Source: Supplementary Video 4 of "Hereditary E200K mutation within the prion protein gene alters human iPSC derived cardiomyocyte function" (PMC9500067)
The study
The authors differentiate cardiomyocyte cultures from human induced pluripotent stem cells (iPSCs) of an asymptomatic carrier of the PRNP E200K mutation, which causes familial Creutzfeldt-Jakob disease, of control donors and of a Down Syndrome donor. They also use CRISPR-Cas9 lines matched for genetic background. They compare electrical activity, cell health and mitochondrial function.

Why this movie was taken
It is part of the first visual check of the differentiated cultures. It is a single brightfield view from an inverted microscope with a colour camera; there is no fluorescent marker, so colours and dark areas report no label. By file order this is most likely the E200K carrier culture, but the file numbers do not match the numbers in the text, and it could be a control culture. No treatment is mentioned for it. Exact culture age, frame interval and scale are not given.

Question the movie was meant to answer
Does the differentiated culture show spontaneous movement, and if so, where in the field and with what rhythm?

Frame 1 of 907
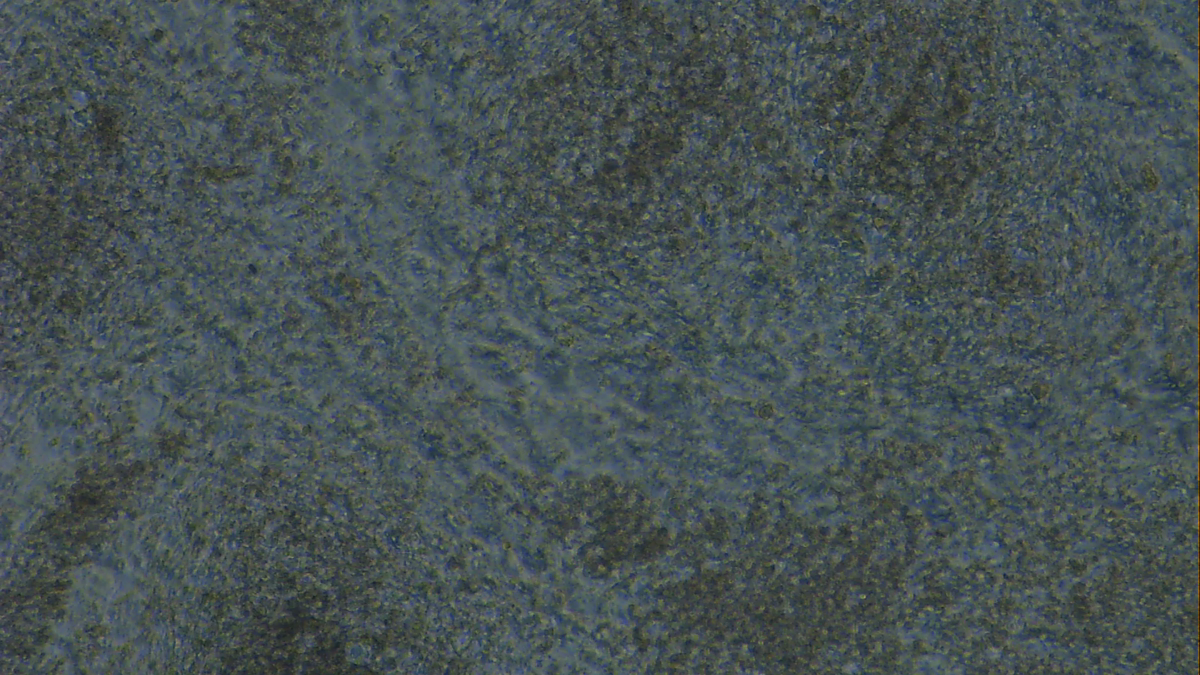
These iPSC-derived cells have built a crowded, nearly continuous sheet whose thickness varies: dense, granular mounds absorb and scatter more light, while thinner stretches between them hold flatter, elongated cells aligned in swirling tracks. The mounds are probably multilayered cell aggregates, perhaps with some dying cells and debris; the tracks could be cardiomyocyte bundles, stromal cells or both, since brightfield contrast cannot identify cell type. A few rounded bodies on the sheet are probably loose or dead cells.

In other iPSC-cardiomyocyte cultures, immature cells depolarise spontaneously through pacemaker currents and calcium cycling. Calcium entering through L-type channels triggers further release from the sarcoplasmic reticulum, troponin binds it, and myosin pulls on actin until SERCA and the sodium-calcium exchanger clear it. Gap junctions pass the depolarisation on, so well-connected cells beat together, while non-muscle cells are merely tugged along.

The movie asks whether this sheet does that, where, and how regularly. The prion protein sits on the cell surface, and whether E200K alters beating is the study's wider question; one culture of uncertain genotype cannot answer it. This single frame shows a dense, attached culture, but not whether it is contracted, relaxed or quiescent; only displacement that recurs and recoils will reveal beating.

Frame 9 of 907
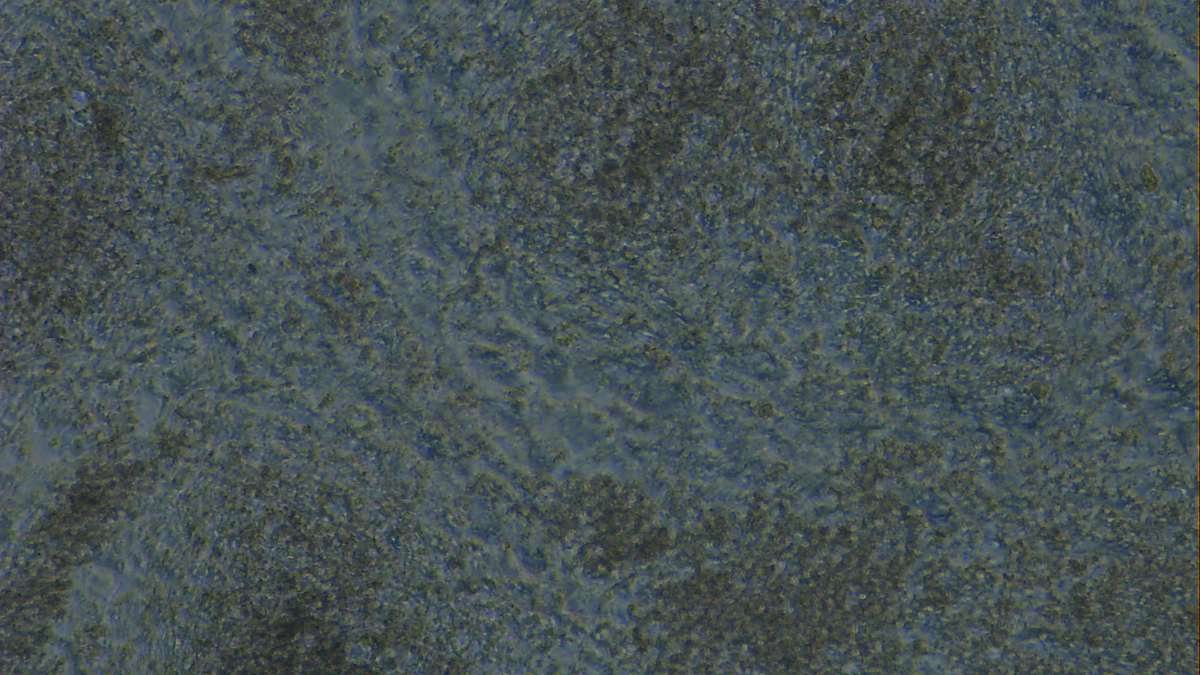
The sheet finishes a very small settling movement and then rests, with no new contraction over these eight frames. Between frame 1 and about frame 5, tract cells and cells along the mound margins creep by at most about a tenth of the width of a rounded body, then stop; neighbouring regions creep by different amounts, so the tissue itself is deforming slightly. This is probably the tail of a relaxation that began before the movie, but no pull has been seen yet that would prove it.

The stillness that follows does not mean the culture cannot beat. In other iPSC-cardiomyocyte cultures, beats are often separated by a second or more of rest while pacemaker currents slowly bring the membrane back to threshold and cytosolic calcium stays low. If eight frames cover only a fraction of a second, as is probable for live video, this interval could fall entirely within such a pause. Non-muscle cells, or contractions too weak to move a dense, attached sheet, would look much the same, so a longer stretch is needed.

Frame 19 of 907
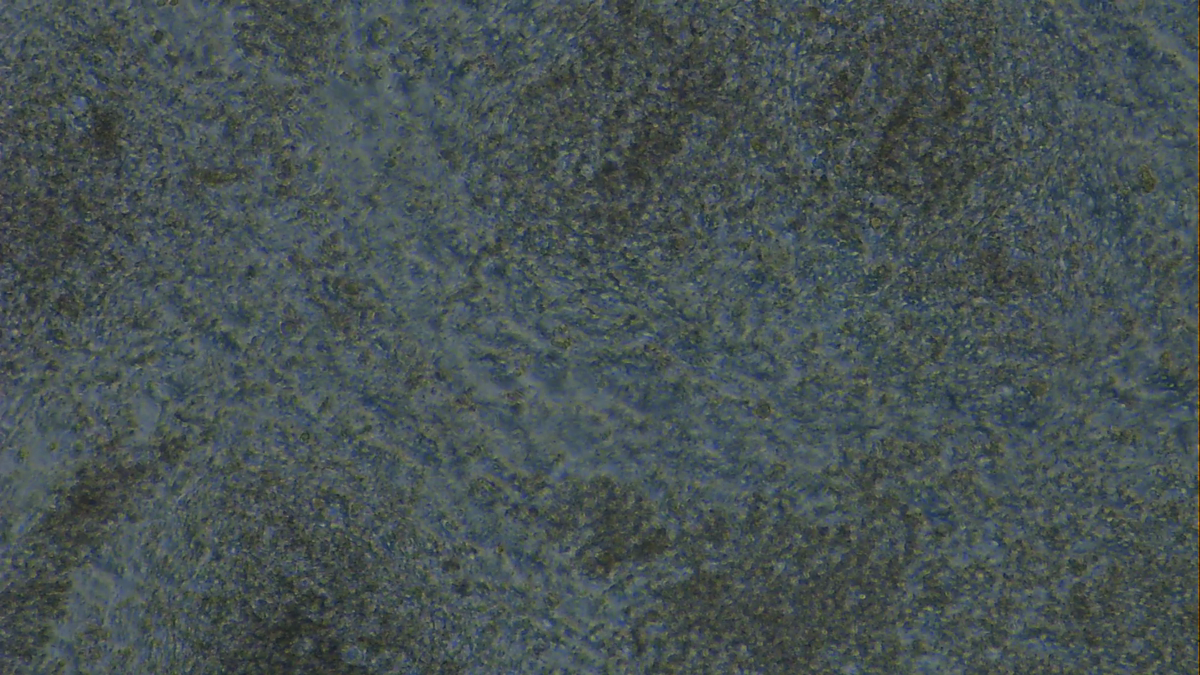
A patch of the sheet now starts to move, probably as cardiomyocytes in or beside the lower mound begin to shorten. Until about frame 14 the cells hold still. By frame 17, cells in the neighbouring thin tract have shifted toward the mound, and by frame 19 those at its edge have moved by about a third of a rounded body's width while the mound tissue itself is squeezed together. Cells at the far side of the sheet are almost unmoved at frame 17, but by frame 19 those outside the second upper mound have begun to move the opposite way, toward the paired upper mounds. Opposite movements in one frame mean local deformation rather than the dish or camera moving, and hint that a second site starts to shorten slightly later.

The stillness described earlier therefore fits a pause before activity. In other iPSC-cardiomyocytes, contraction starts only after the calcium transient has begun to rise (PMC5754453), and attached neighbours are dragged along, so the moving cells need not all be muscle. No recoil has appeared yet; relaxation and a repeat are needed to call this a beat.

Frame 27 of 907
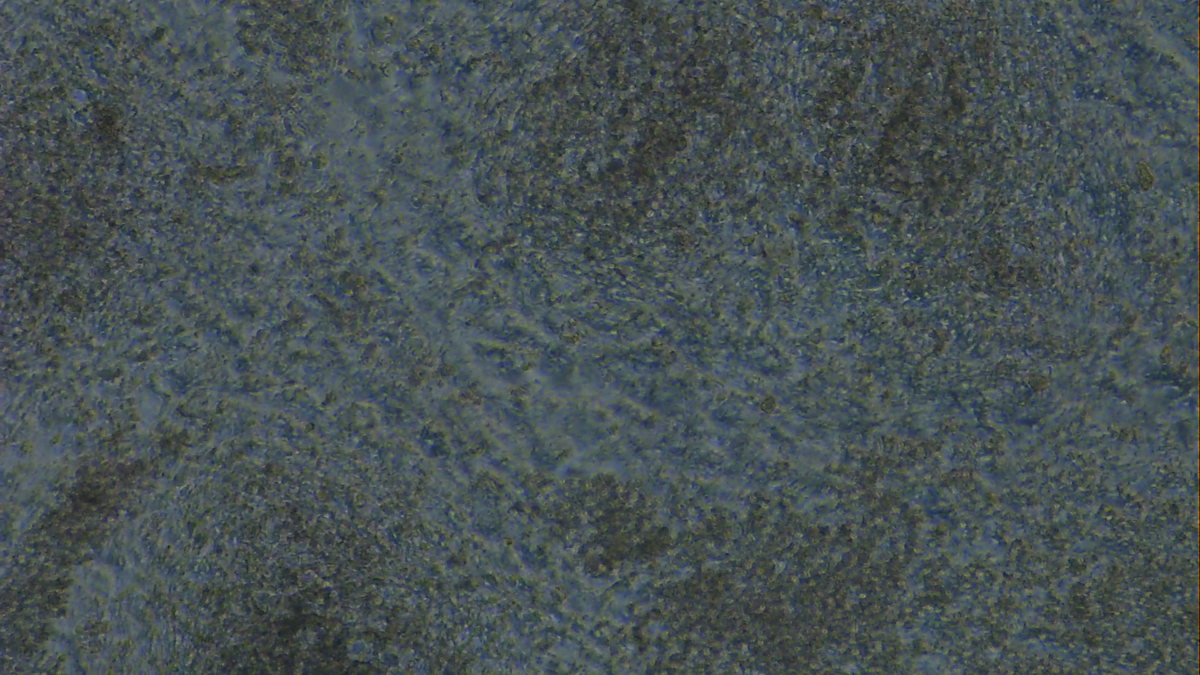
A second, stronger contraction now takes over around the paired upper mounds, probably while the cardiomyocytes of the lower mound relax. Between frames 19 and 21, cells at the lower mound's edge move little, but those at the edge of the larger upper mound reverse and are drawn toward it. By frames 23–25, cells from the central tract, from the far margin and from below all converge on the tissue in and between the two upper mounds, which is compressed by about 5% in area. Cells along the lower mound's edge cross their starting positions at about frame 24 and by frame 27 lie well beyond them, displaced about three-quarters as far as they had first been pulled.

Elastic recoil alone should not gather cells from several sides or carry an attached sheet so far past rest, so muscle in the upper tissue probably shortens actively and drags the relaxing lower side with it. In relaxing cardiomyocytes, SERCA and the sodium-calcium exchanger lower cytosolic calcium and cross-bridges detach, which makes the tissue easier to stretch. The upper tissue follows the lower by about four frames, which could reflect conduction through gap junctions or two coupled pacemakers. A settled rest position and a repeat are still needed.

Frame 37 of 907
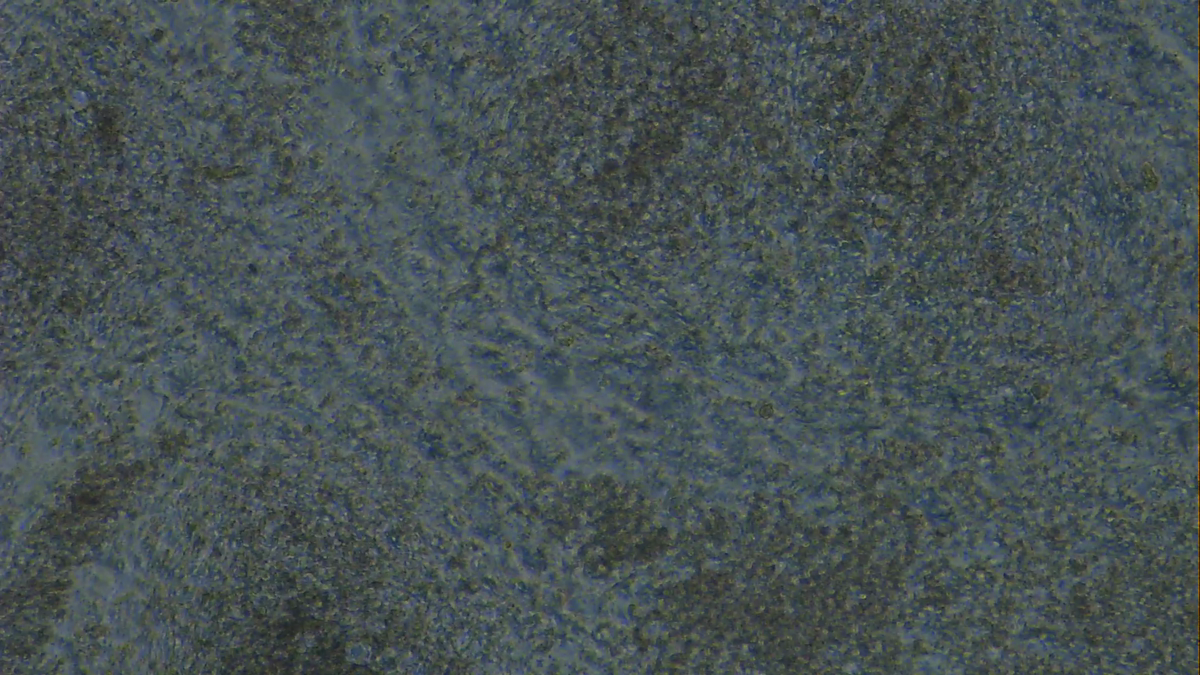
The sheet now returns and comes to rest, probably as cardiomyocytes around the paired upper mounds relax. At frames 28–29 nearly the whole sheet still leans away from the lower mound. The displacement is about halved by frame 32–33 and down to roughly a tenth by frame 37. Cells at the edge of the larger upper mound, the slender curved structure beside them and cells at the far margin all swing back by a third to nearly a half of a rounded body's width. The rounded body in the tract returns along an arc instead of retracing its path, so different regions let go at slightly different times. The compact lower clump and the tissue beside it move least throughout.

The return is smooth and needs no further pull from the lower mound: as calcium falls and cross-bridges detach, stretched matrix, neighbouring cells and titin can restore the layout. The near-stillness at frame 37 suggests these forces are balancing. The excursion that began near frame 14 therefore has the form of a beat, a lower pull followed by an upper pull and then relaxation. One such excursion gives no rhythm yet.

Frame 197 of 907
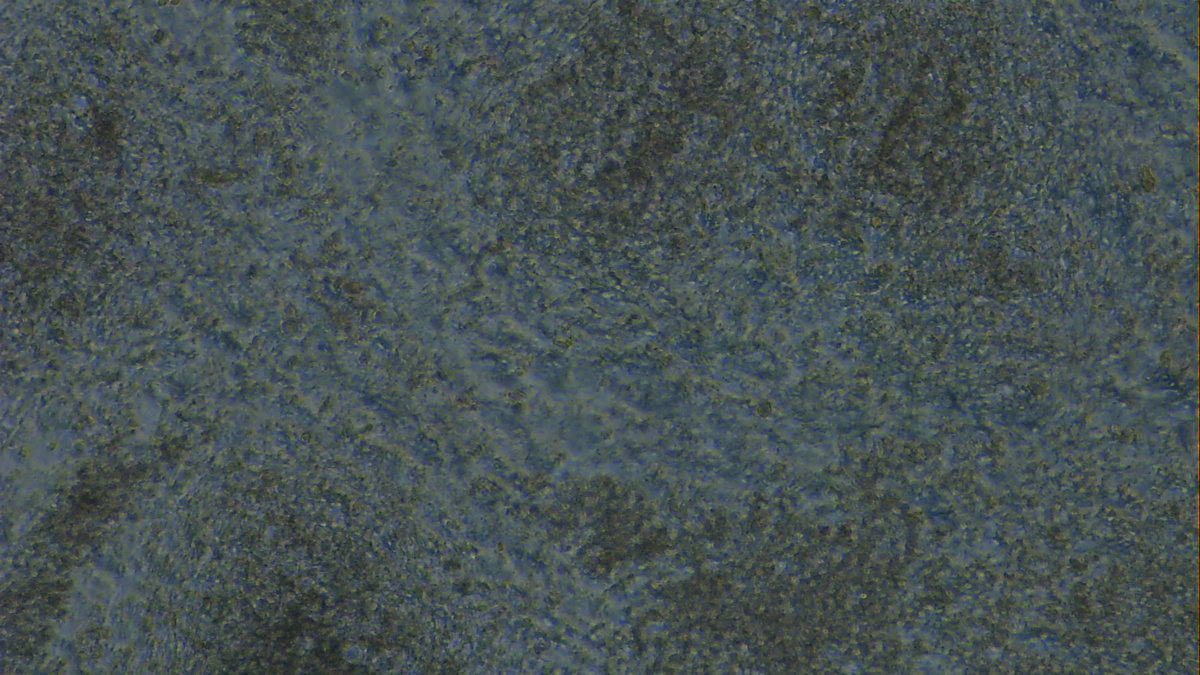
The cardiomyocytes are beating spontaneously, and at this frame the next beat has already begun. In the cycle before it, cells at the edge of the larger upper mound and the slender curved structure beside it are drawn toward the mound by about frames 165–170, are halfway back by 175 and almost home by 179, and the sheet rests until about 191. By 197, cells at the edge of the lower mound have again moved toward it by about a third of a rounded body's width, and cells outside the second upper mound are just starting to be drawn inward. The beat thus restarts in the same order, lower side first and upper side shortly after. The compact clump in the lower mound barely moves.

A pull followed by a spell near rest suggests calcium-triggered shortening, then calcium removal and elastic recoil. That both sites act again, in the same sequence, argues for coupled muscle at both places rather than one source and a rebound.

The six pulls begun since frame 14 start 35–36 frames apart, so the rhythm is regular so far, though without a frame interval it gives no beat rate. Mounds, tracts and attached bodies keep their layout, so repeated loading has not visibly detached or remodelled the sheet.

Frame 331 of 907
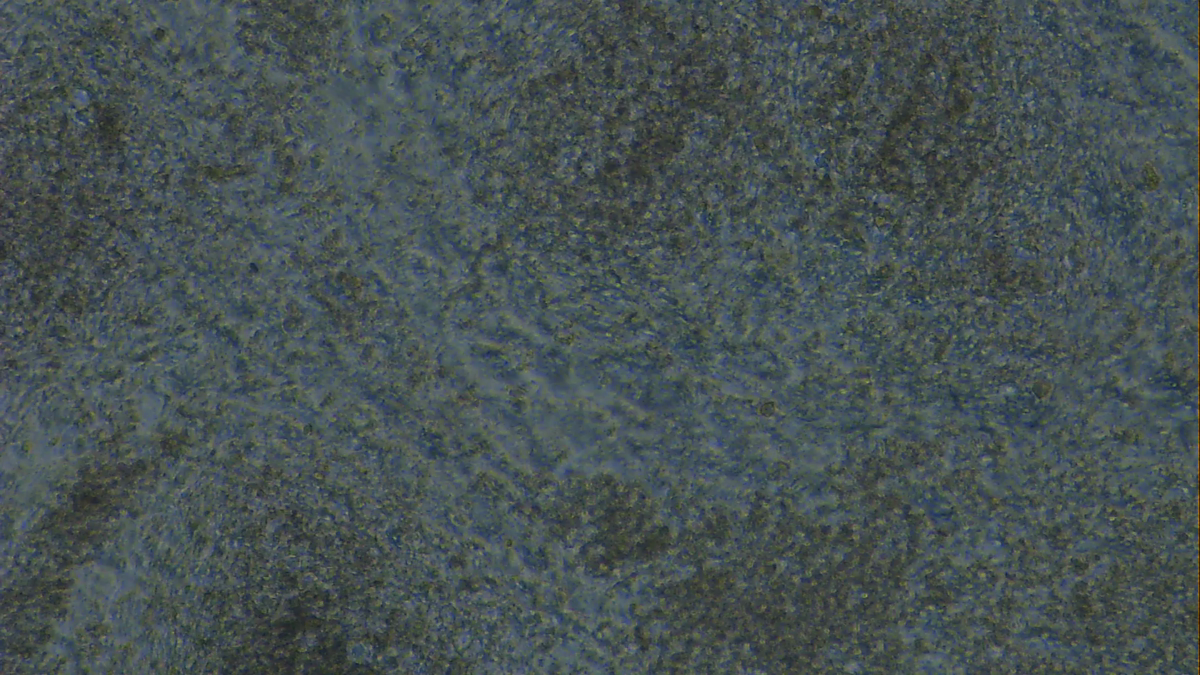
The cardiomyocytes are still contracting in two places in succession. Around frames 299–304, cells and a small attached body at the edge of the large lower mound shift toward it and its granules look more crowded; by about 307 they are back at their starting place. They do not stop there: at 309–313, while cells at the edge of the larger upper mound are pulled to their furthest point, the lower-edge cells lie about two-thirds as far on the other side, and the central tract cells lie toward the upper mounds. The sheet is about halfway back by 317, almost home by 321 and quiet to 331.

So large an overshoot is hard to get from elastic recoil in a damped, attached sheet, so an active upper pull follows the lower one. Upper shortening trails lower shortening by about four frames, as in every cycle since the first. Excitation spreading through gap junctions would explain such a fixed order and delay, though two coupled pacemaker sites could too. The beats in between have kept coming every 35–36 frames without a gap. Mounds and tracts keep their layout, so beating has not visibly remodelled the sheet.

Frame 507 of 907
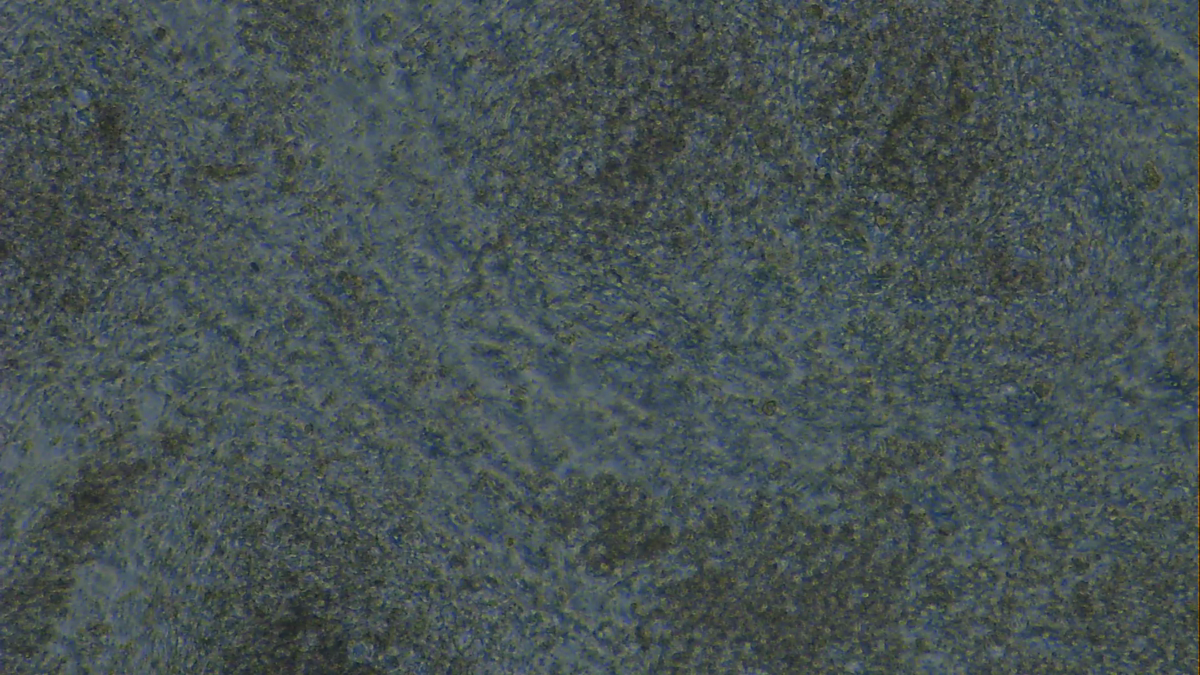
The cardiomyocytes are still beating and returning to nearly the same resting arrangement. In this cycle the sheet is almost still until about 475. By 479–480, cells at the edge of the lower mound have moved toward it, and cells at the edge of the larger upper mound are tugged the same way, away from their own mound, by about half as far as they later travel toward it. The lower pull therefore still comes first. The upper-edge cells then swing toward the upper mound by 485 and remain displaced at 489 as its granules crowd together. They are still well short of home at 493, almost home at 498, and rest through 507.

The quick swing and slower return suggest abrupt calcium release, then more gradual calcium clearance and cross-bridge detachment. The upper pull near 487 and all those since frame 331 keep a cycle of 35–36 frames, so whatever paces the sheet is stable. The unchanged mounds and tracts suggest that cell attachments withstand this repeated load, with no visible fatigue or remodelling.

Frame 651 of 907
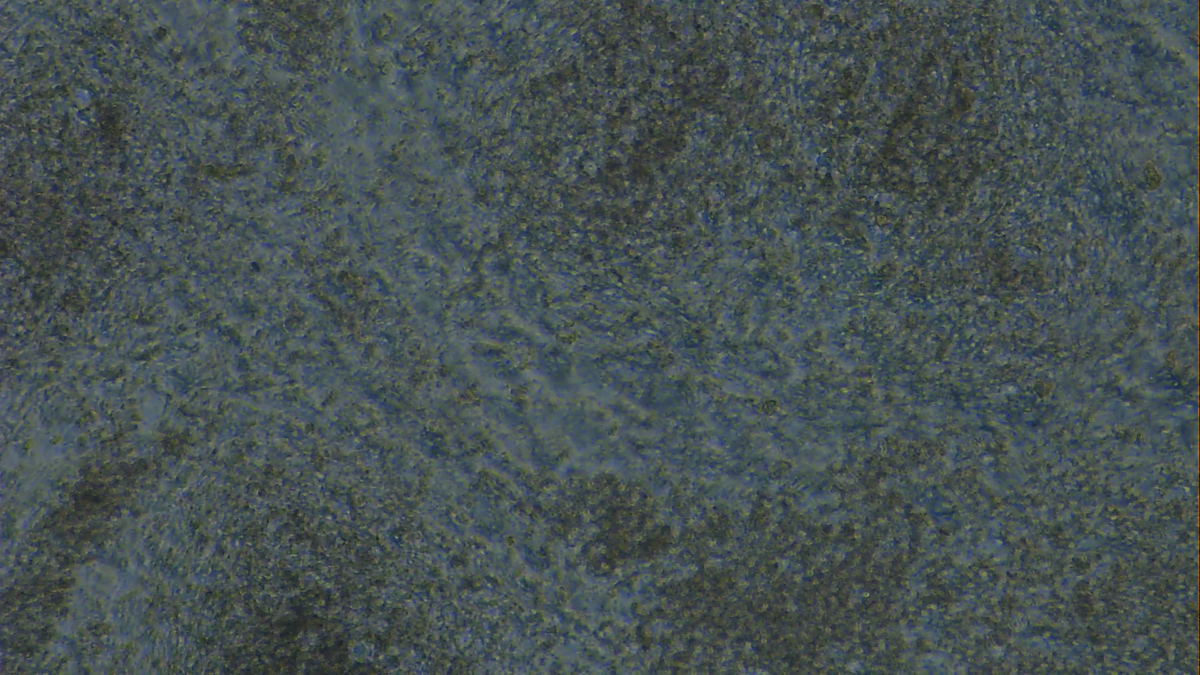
The cardiomyocytes are still beating on the same schedule, with the lower mound again pulling first. The sheet is near rest at 615–617. By 619–623, cells at the lower mound's edge have moved toward it by about a third of a rounded body's width. The rounded body in the tract and the granular cells near the larger upper mound are then drawn toward that mound from about 624, remain displaced at 629, are only partly back at 633, mostly back at 637 and almost home by 641, then lie still to 651. The upper pull near 627 comes four cycles after the one near 487, and the beats between them were also evenly spaced.

In spheroids of other iPSC-cardiomyocytes, a stimulus that forces an early beat shifts the timing of the next one (PMC12900431), so the unbroken phase argues against extra or premature beats here. A steady period fits one dominant pacemaker, but several coupled sites would look the same. The fixed lower-then-upper order shows that both regions share the rhythm. Mounds and tracts rest as they did at 507, so ongoing beating has not visibly remodelled the sheet.

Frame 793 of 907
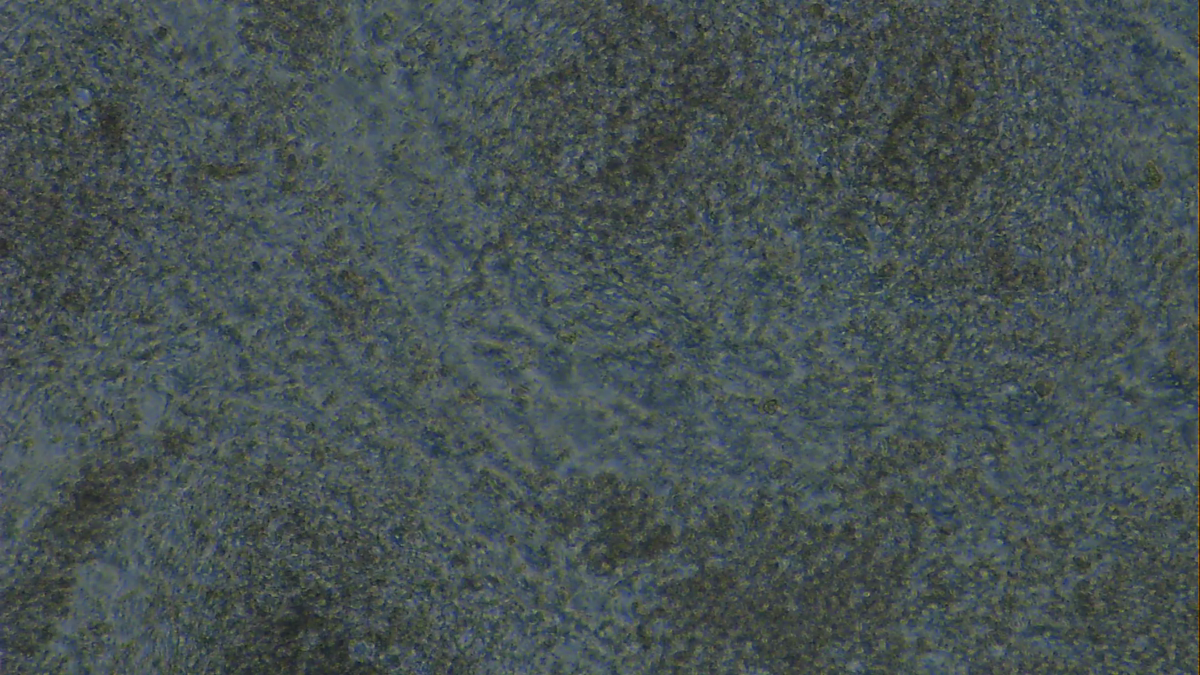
The cardiomyocytes are still beating, and the sheet returns to almost the same resting shape, so repeated contraction has caused no visible detachment or remodelling. The sheet rests until about 760. By 763–766, cells at the edge of the lower mound are pulled toward it by about a third of a rounded body's width, while the rounded body in the tract shifts only slightly. That body is then drawn toward the larger upper mound by 771, swings sideways at 775, is still partly displaced at 779 and almost home by 783, and the sheet stays quiet through 793. The two pulls keep the order and spacing of earlier beats.

The upper pull falls about 144 frames, or four cycles, after the one near 627, and each beat in between arrived on time, so the rhythm is steady. The motion still rises quickly and recoils more slowly, which fits calcium release followed by slower clearance and elastic return, although motion alone does not report calcium. Timing also cannot distinguish a single pacemaker from several coupled ones, but the constant delay between the two regions means that they stay tightly coupled.

